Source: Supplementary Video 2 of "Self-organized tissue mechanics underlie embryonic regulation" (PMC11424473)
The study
The authors combine live imaging, drugs, mechanical perturbations and modelling to ask how tissue mechanics and gene expression relate in the quail epiblast, the disk of cells that forms the embryo, around gastrulation.

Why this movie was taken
Intact stage XI embryos expressing membrane GFP were cultured at 38 °C with drugs in the medium. Rows, top to bottom: control; calyculin A (used to raise myosin activity); H1152 (used to lower it); Ski-1 (SRC kinase inhibitor, used to block mechanosensitive β-catenin phosphorylation). Left column: not raw images but computed deformation maps, an initially square grid carried by the measured tissue motion; red is contraction, blue is expansion. Right columns, which appear later: stills of RNA staining in fixed embryos, Gdf1 (rainbow scale) and Bra (magenta, primitive streak marker). Live images were taken every 6 min; no clock is printed. Scale bars 1 mm. The white asterisk in the Ski-1 row is not explained.

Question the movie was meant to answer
How does each drug affect tissue motion and deformation, and what are the Gdf1 and Bra patterns in each condition?

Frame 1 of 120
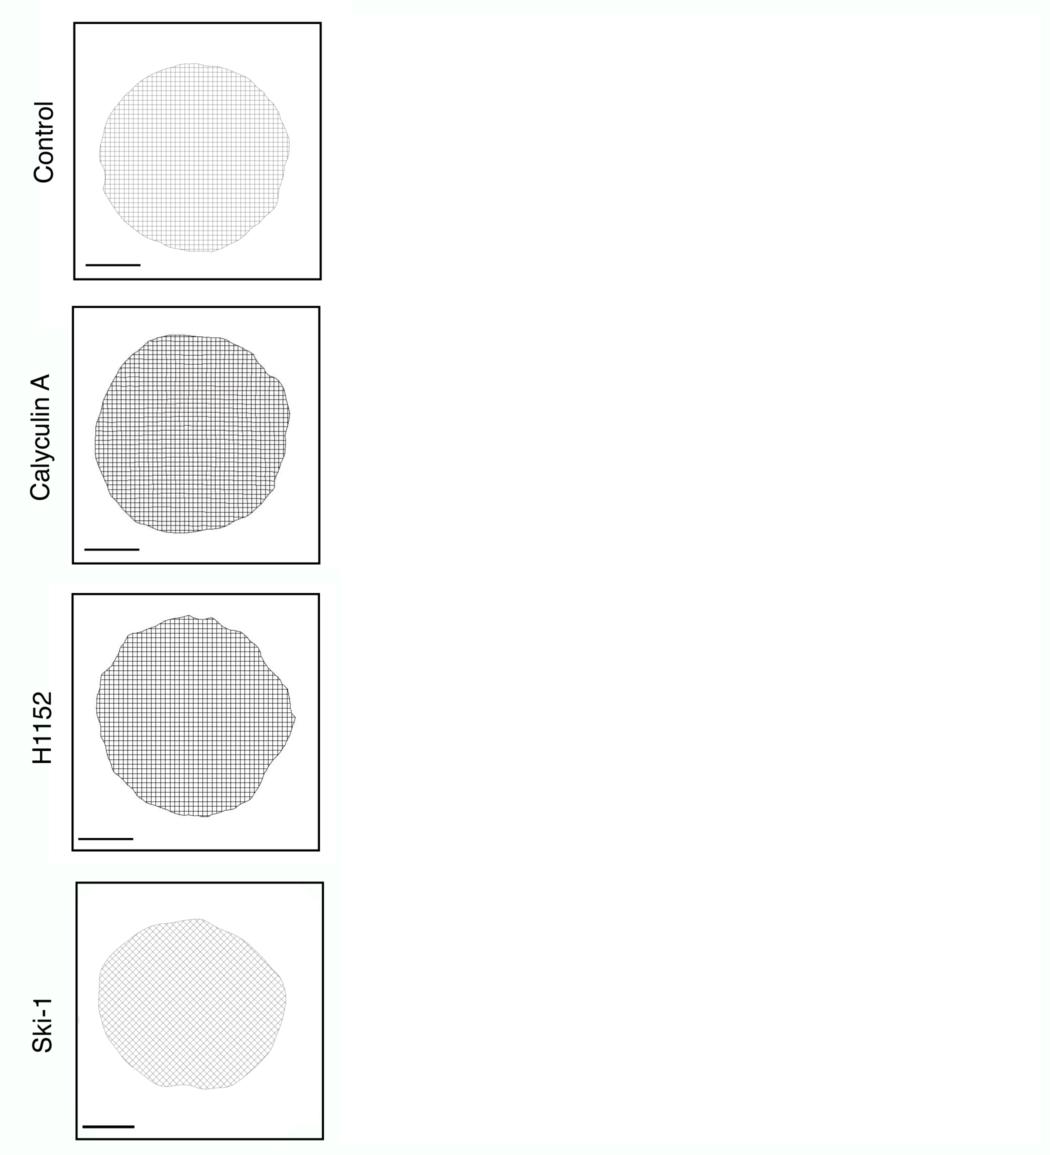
The quail epiblast is an epithelial sheet in which a central embryonic territory is surrounded by extraembryonic tissue that spreads over the yolk. From earlier work in birds, actomyosin at the margin between the two contracts most strongly posteriorly. This drives the sheet into two counter-rotating flows that carry cells into the primitive streak. The posterior margin also expresses Gdf1, a TGF-β family signal that helps induce the streak, where cells switch on Bra.

The experiment asks whether force also helps decide where these genes are expressed. Calyculin A blocks phosphatases and so should keep myosin phosphorylated and active, while H1152 inhibits ROCK and should weaken contraction. Ski-1 should leave the motor itself intact but block SRC-dependent phosphorylation of β-catenin, a possible route from tension to transcription. None of these drugs is perfectly specific.

All four epiblasts are at their reference state: each is a roughly round disk about 3.5 mm across, so the maps probably include extraembryonic tissue. The grids are essentially regular, with no clear contraction or expansion accumulated yet. The diagonal Ski-1 mesh probably reflects reorientation of that embryo, not shear. With no axis marked and no RNA stills shown, neither the posterior side nor gene expression can be read yet.

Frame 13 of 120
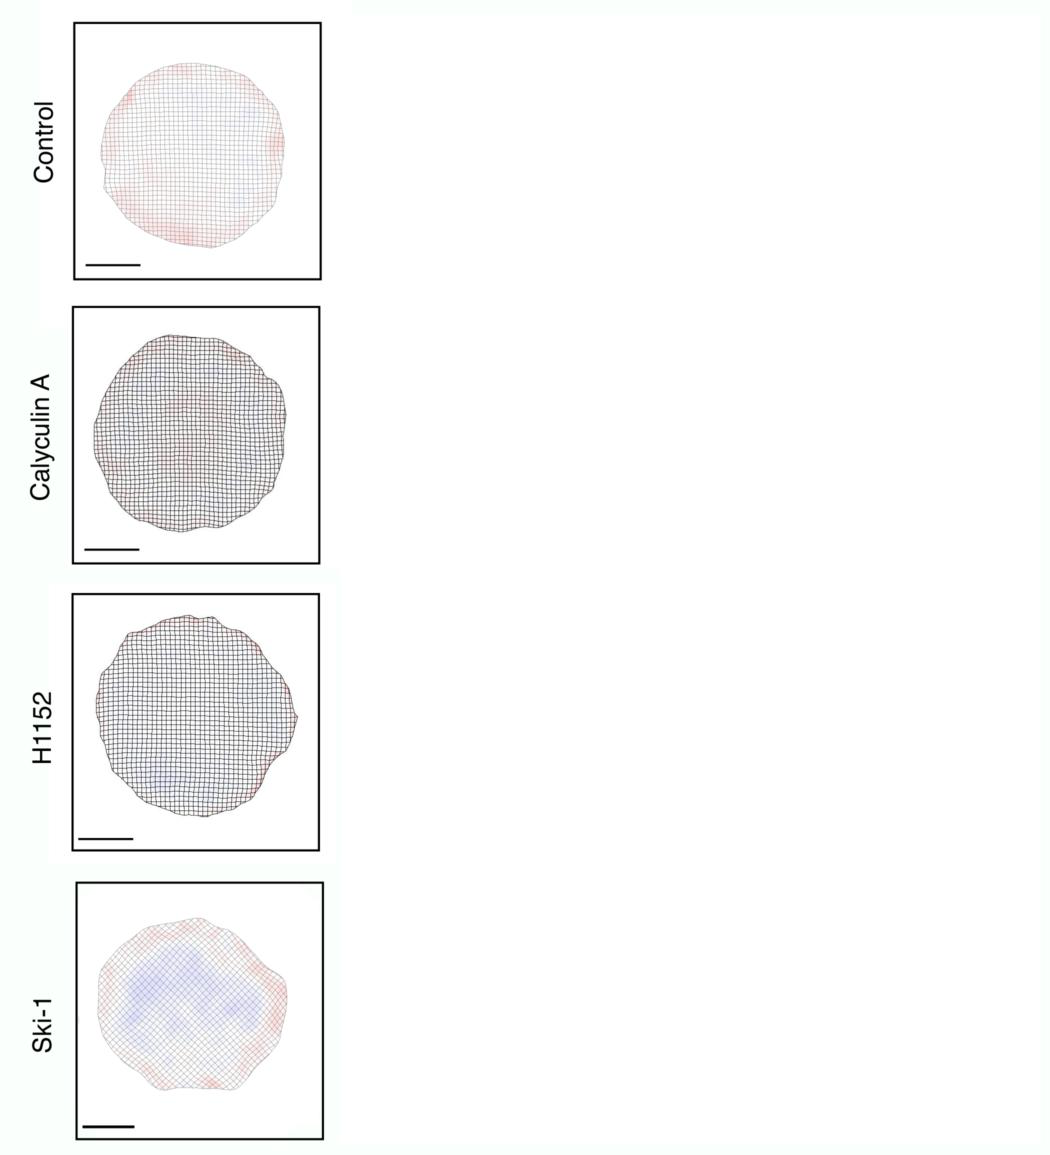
The control epiblast has begun to deform unevenly and draw inward. Its periphery contracts, most strongly along the lower edge with smaller patches elsewhere, while parts of the interior expand weakly. At this size the outer rim is probably extraembryonic rather than the contractile embryonic margin, so this early rim contraction could be the extraembryonic sheet shrinking as it settles in culture. The lower side may be posterior, but no paired swirling flows confirm it.

Under Ski-1, the centre expands and the rim contracts, more distinctly than in the control. This pattern appears almost at once and then builds more slowly, while the disk as a whole starts to spread. The abrupt start could reflect settling in culture, so it says little yet about whether the embryonic motor works without SRC.

The calyculin A epiblast contracts faintly in its middle as well as in patches at its edge, as expected if myosin is activated beyond its usual margin domain. The H1152 epiblast shows slight interior expansion and a thin contracted stretch of edge, and edges outward by about 2% in area, consistent with weakened actomyosin. All differences are still small, and each row shows one embryo.

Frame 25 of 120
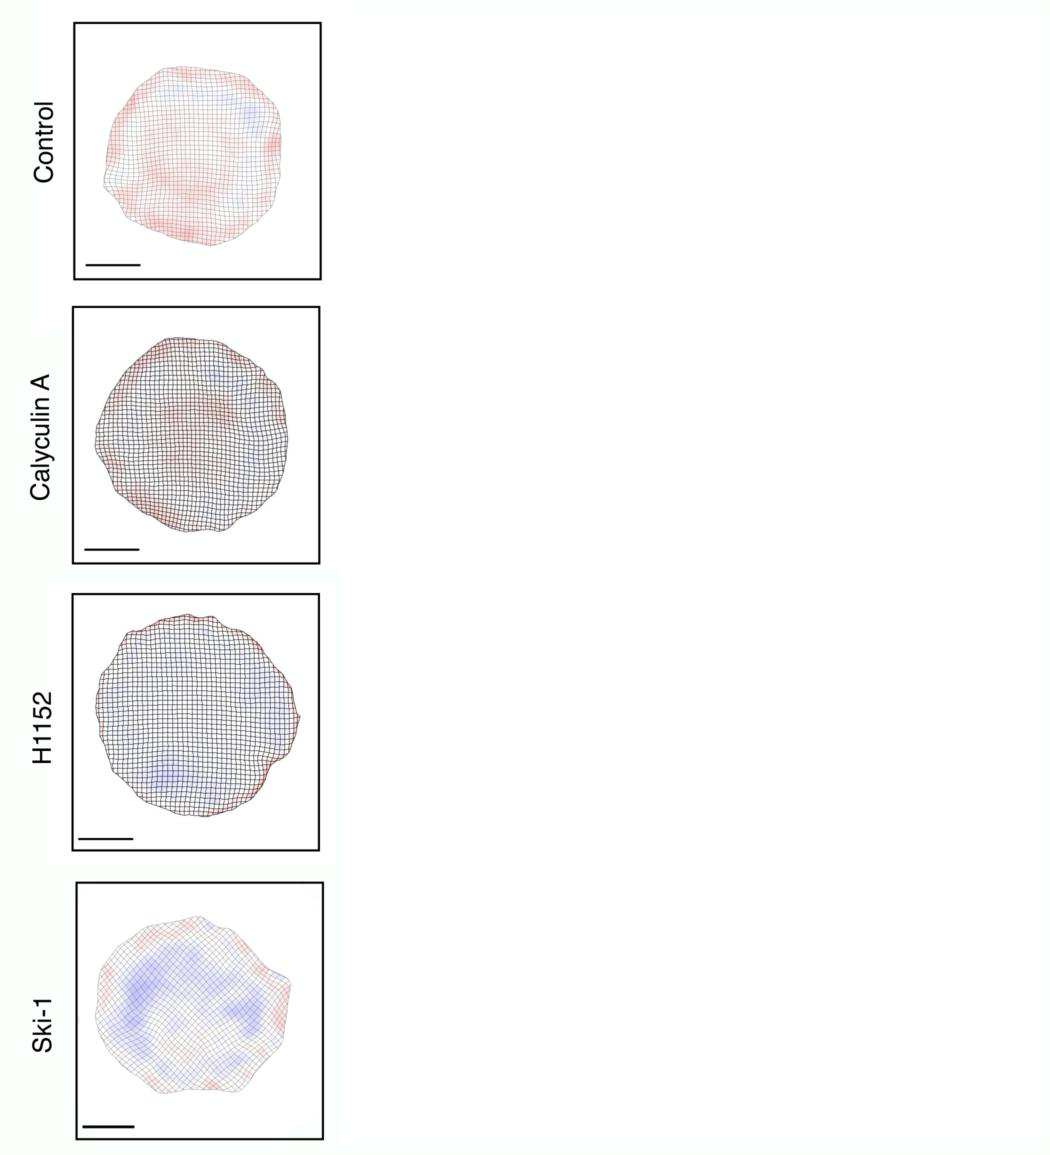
The control epiblast now contracts inside the disk as well as at its rim: a broad arc has strengthened below the centre, where tissue was near neutral or weakly expanding, while one patch toward the opposite side expands. This inner arc is a good candidate for the posterior embryonic margin, and the whole disk has shrunk by about 8% since the start. Tissue still moves mainly inward, without evident paired flows.

The calyculin A epiblast intensifies its central contraction, an arch above the middle, and its edge patches. Since the control also contracts internally, internal contraction alone is not evidence for ectopic myosin activity; its position away from the lower side is the more unusual feature.

Under H1152, the mesh stays nearly regular, with slowly growing expansion patches and a thin contracted edge, as expected if ROCK-dependent tension is low. The disk keeps spreading rather than shrinking.

Under Ski-1, expansion retreats from the lower centre into a horseshoe, the rim contraction fades, and faint contraction appears within. If strain is accumulated from the start, that inner tissue has recently begun contracting, so its motor activity probably persists.

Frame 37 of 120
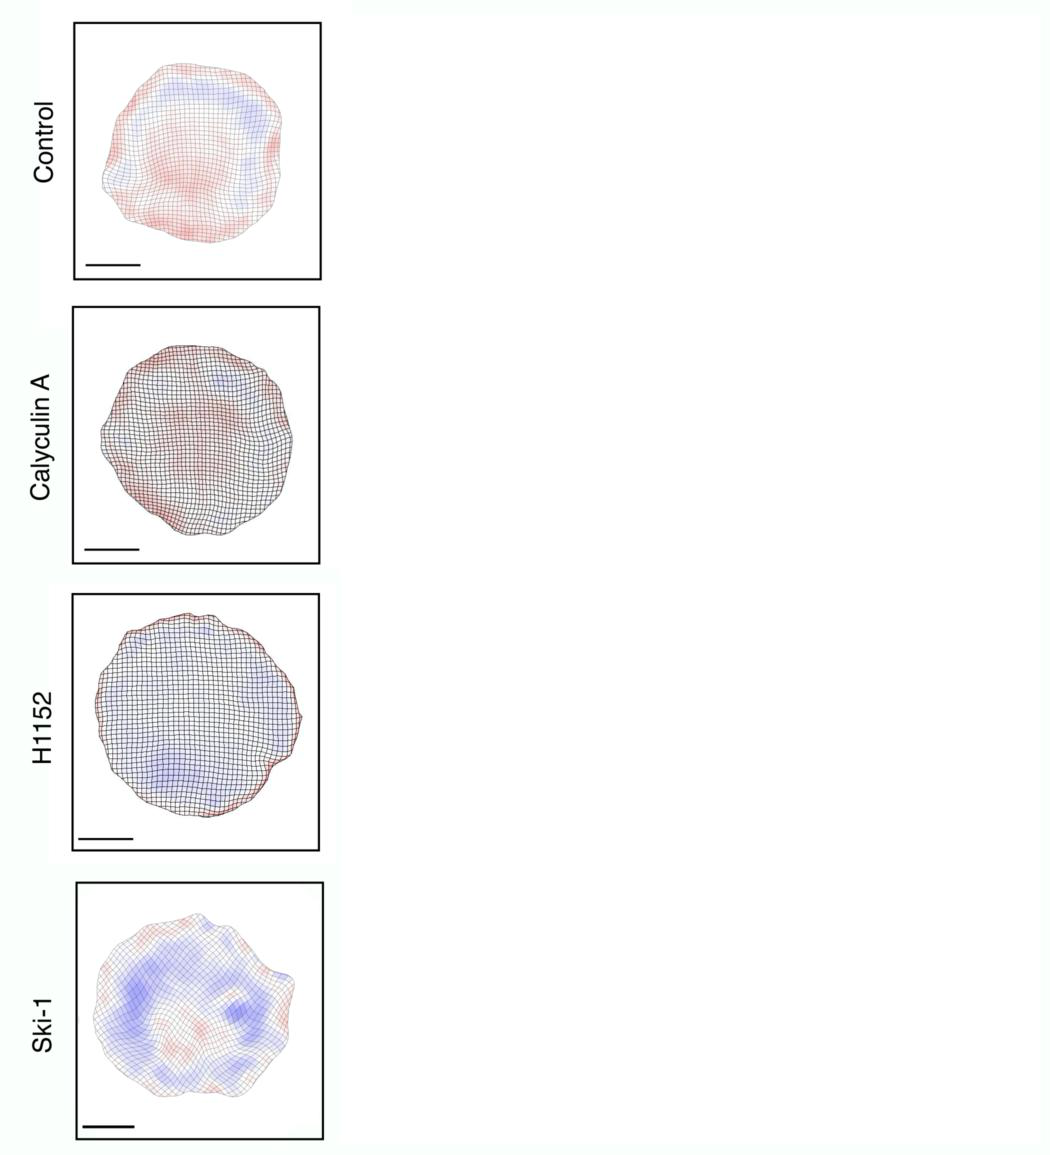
The control epiblast starts to swirl: two counter-rotating flows now appear in the bending mesh, with tissue moving posteriorly along both flanks and turning toward the midline. This is the motion expected to feed a streak, and it supports a posterior lower side. Contraction deepens below the centre, where grid lines bow and crowd together, while the earlier expanding patch lengthens into an arc across the opposite side and down the flanks. The disk has stopped shrinking, so outward spreading probably now balances contraction.

Under Ski-1, similar paired flows build as the inner contraction becomes distinct, supporting persistent motor activity despite SRC inhibition. The surrounding horseshoe expands more strongly than the control's and the disk spreads. A small spot of unusually strong expansion beside a contracted sliver also appears on one flank.

The calyculin A epiblast strengthens its central and edge contraction and keeps shrinking, with only a small expanding patch and no clear paired flows.

Under H1152, no inner contraction or swirl appears; expansion patches deepen slowly in a nearly regular mesh. This is the clearest contrast so far, consistent with inward flow requiring ROCK-dependent actomyosin.

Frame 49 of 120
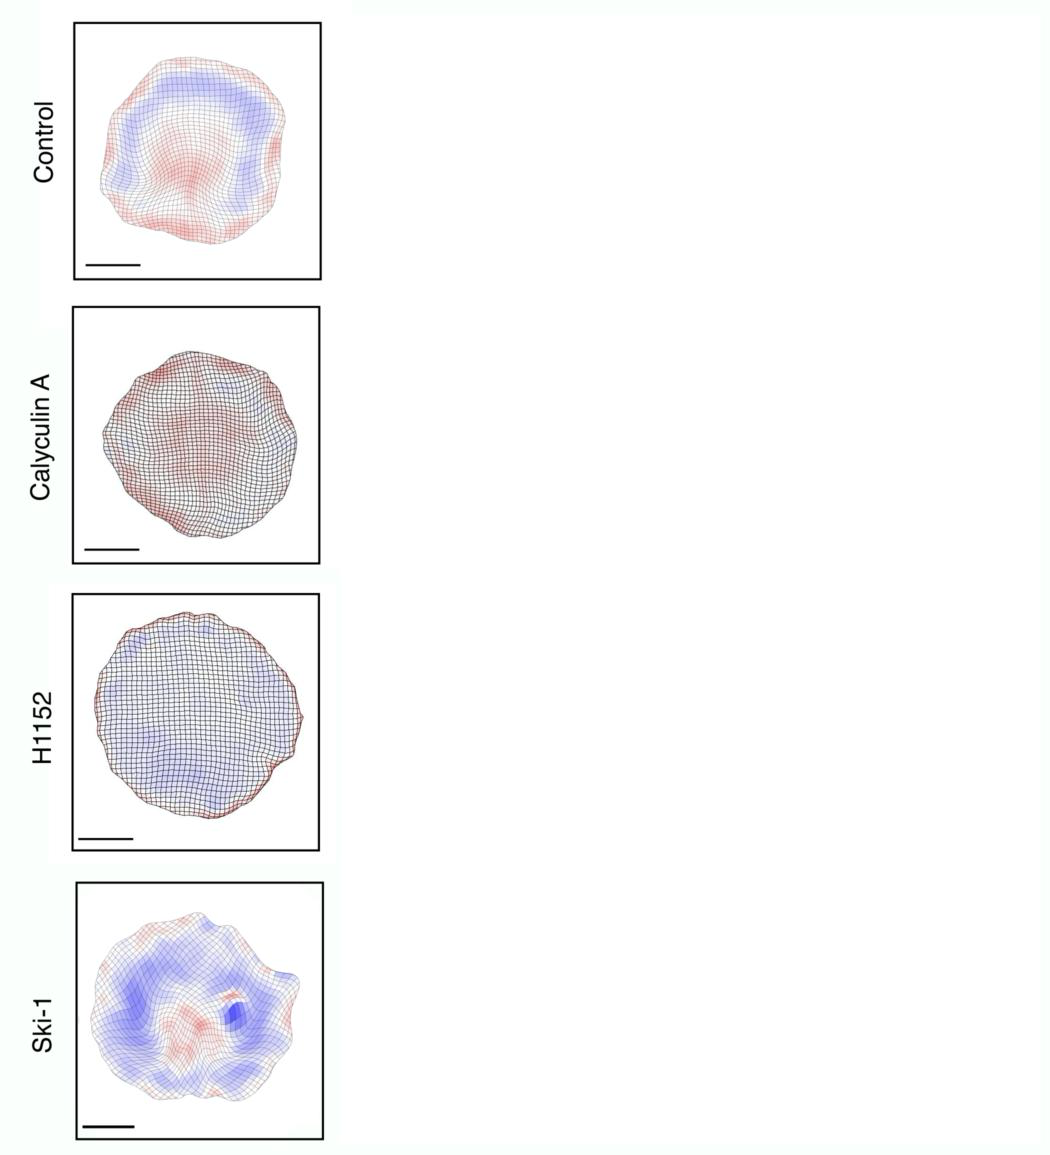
The control epiblast is narrowing its inner contraction toward the midline: the broad contracted territory gains a denser core below the centre, where grid lines pinch together, while the stretching arc closes into a horseshoe down both flanks. Its paired flows strengthen and carry tissue forward along the midline and backward along the flanks, as expected when posterior tissue converges to begin a streak. The disk has also begun to spread, so embryonic convergence and outward expansion now run together.

The Ski-1 epiblast follows suit, with paired flows and a stronger, narrower inner contraction inside its horseshoe, so convergence does not require the blocked SRC step. On its flank, the spot of intense expansion deepens against a contracted sliver. That is probably a local lesion or tracking error, not normal tissue behaviour.

The calyculin A epiblast keeps a broad central contraction without a matching horseshoe; its expanding patch fades and the disk is about 12% smaller than at the start, as expected if widespread contraction outweighs spreading.

Under H1152, the lower expansion spreads and becomes more diffuse, and the disk enlarges steadily without inner contraction. This strengthens the case for ROCK-dependent convergence alongside spreading that does not need it.

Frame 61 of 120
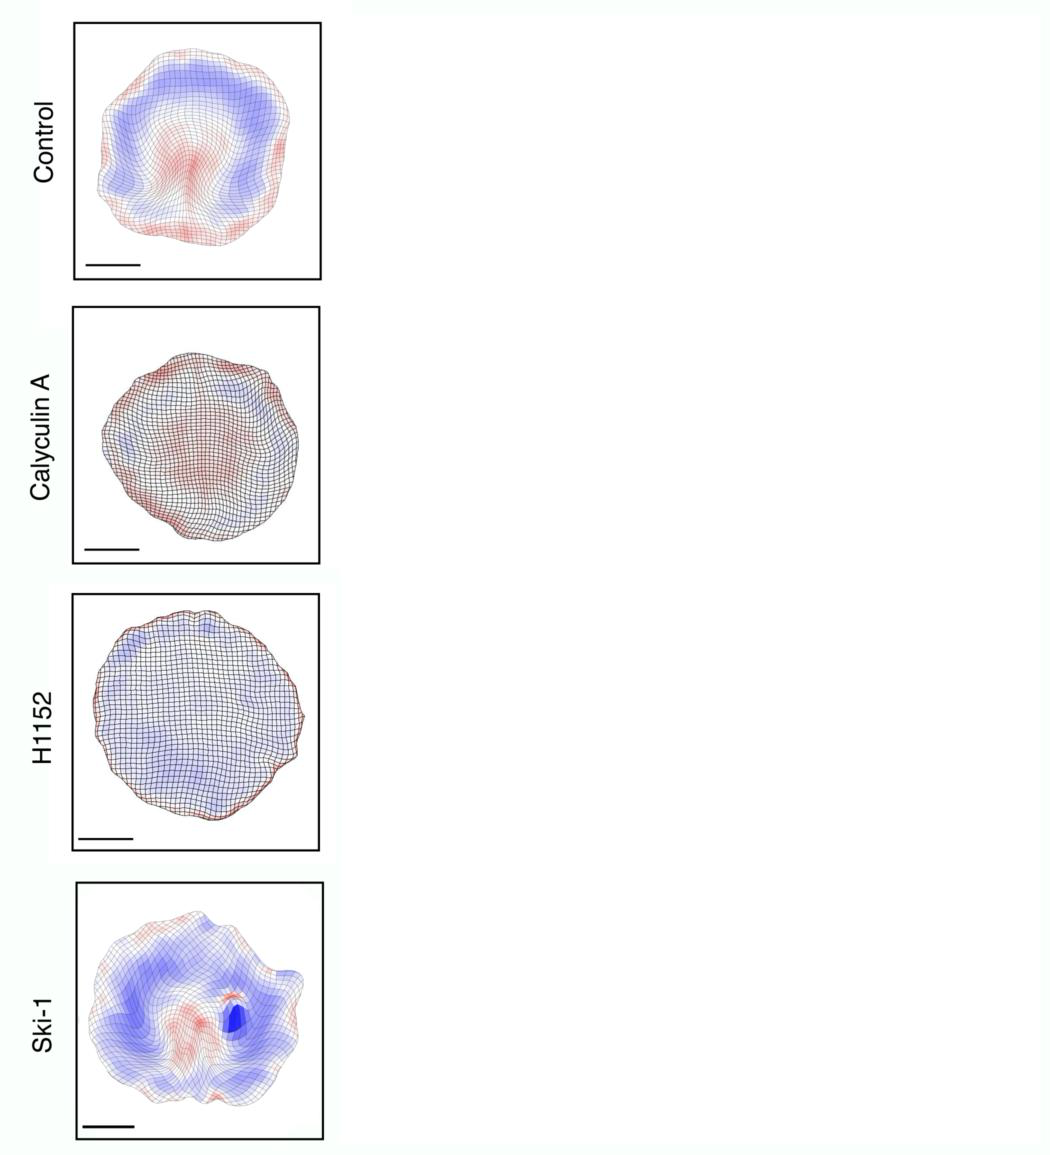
The control epiblast is turning its posterior contraction into a midline band. The contracted core lengthens along the axis, and grid lines fold steeply on both sides of it. Two strong counter-rotating flows bring tissue from the flanks to the posterior midline and carry it forward, the pattern expected to feed a forming streak, though the grid alone cannot show cells ingressing. The surrounding horseshoe stretches further and the disk enlarges, so contraction and stretch are growing together.

The Ski-1 epiblast keeps a similar midline convergence, but its paired flows are now slower than the control's and easing. Its abnormal spot enlarges and intensifies steadily, which makes a real hole being pulled open by surrounding tension somewhat more likely, although tracking across a defect could give the same signal.

The calyculin A epiblast begins to relax the upper part of its broad central contraction while the lower part deepens, without forming a midline. Faint expanding patches return around it and the disk starts to spread again, so net shrinkage was temporary. The H1152 epiblast keeps enlarging gently and its expansion patches widen, still without converging.

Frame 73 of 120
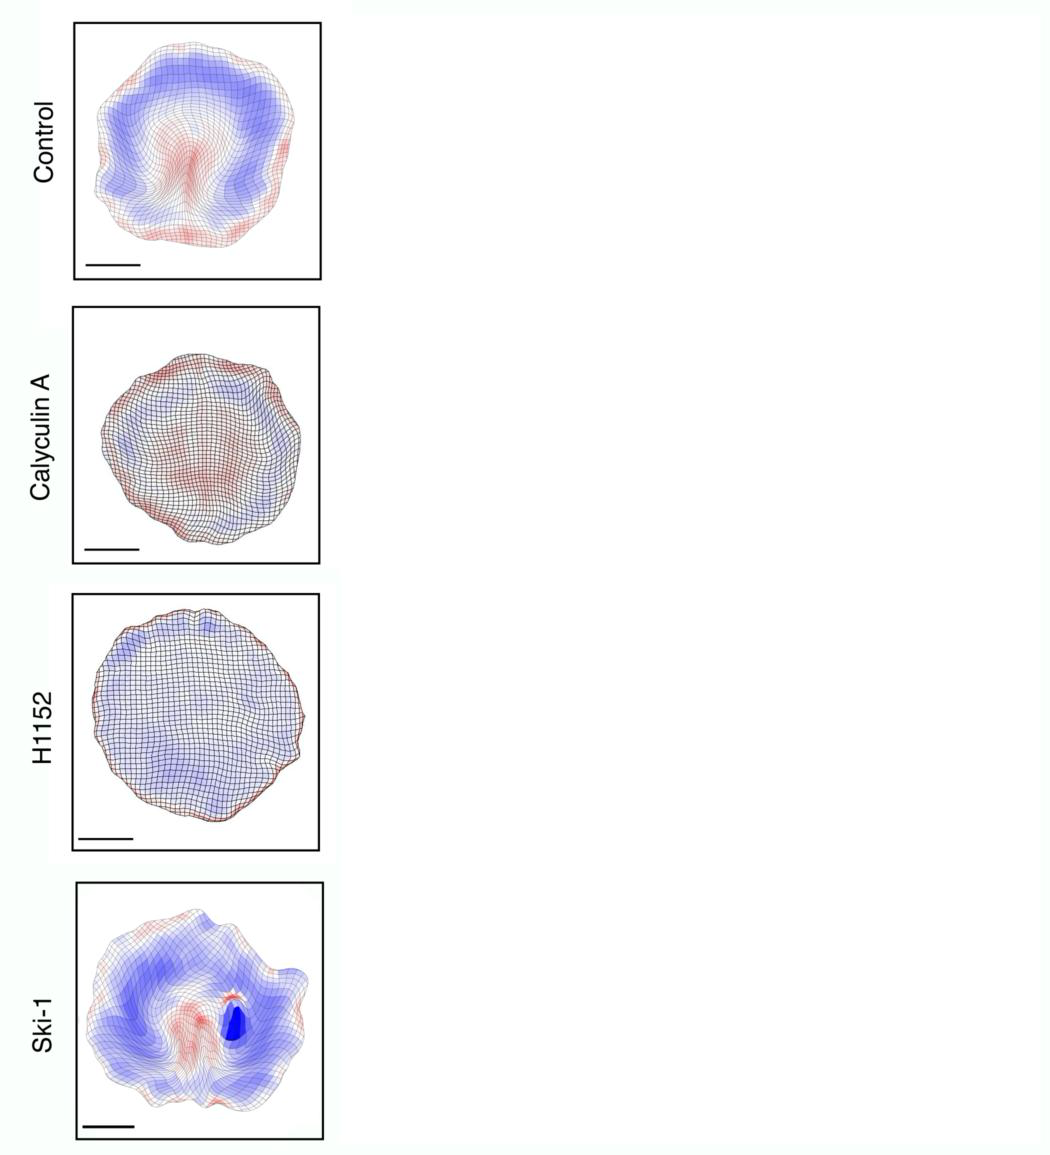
The control epiblast keeps converging on its midline through paired flows while the surrounding tissue spreads. The contracted band becomes narrower and slightly longer, the horseshoe stretches more, and the disk bulges further anteriorly. Lower rim contraction eases a little as outward spreading continues. Its map then stops just before this frame, so its stillness here is the end of the record.

The calyculin A epiblast changes most in pattern. Its central contraction fades further toward the top and concentrates in a lower crescent, while the faint expanding patches join into a partial ring around it. This resembles the control's earlier inner arc, so the tissue may retain some posterior bias and be converging weakly or late, rather than contracting uniformly. There is still no midline band.

The Ski-1 epiblast maintains its midline convergence and keeps spreading, with weaker swirling than the control. Its abnormal spot lengthens along the flank, fitting a gap pulled open by the tissue, though still not proving one. The H1152 epiblast spreads a little more, to about 16% above its starting area, but ends its record with no midline convergence. The control had converged clearly after a similar number of images, so simple delay is less likely.

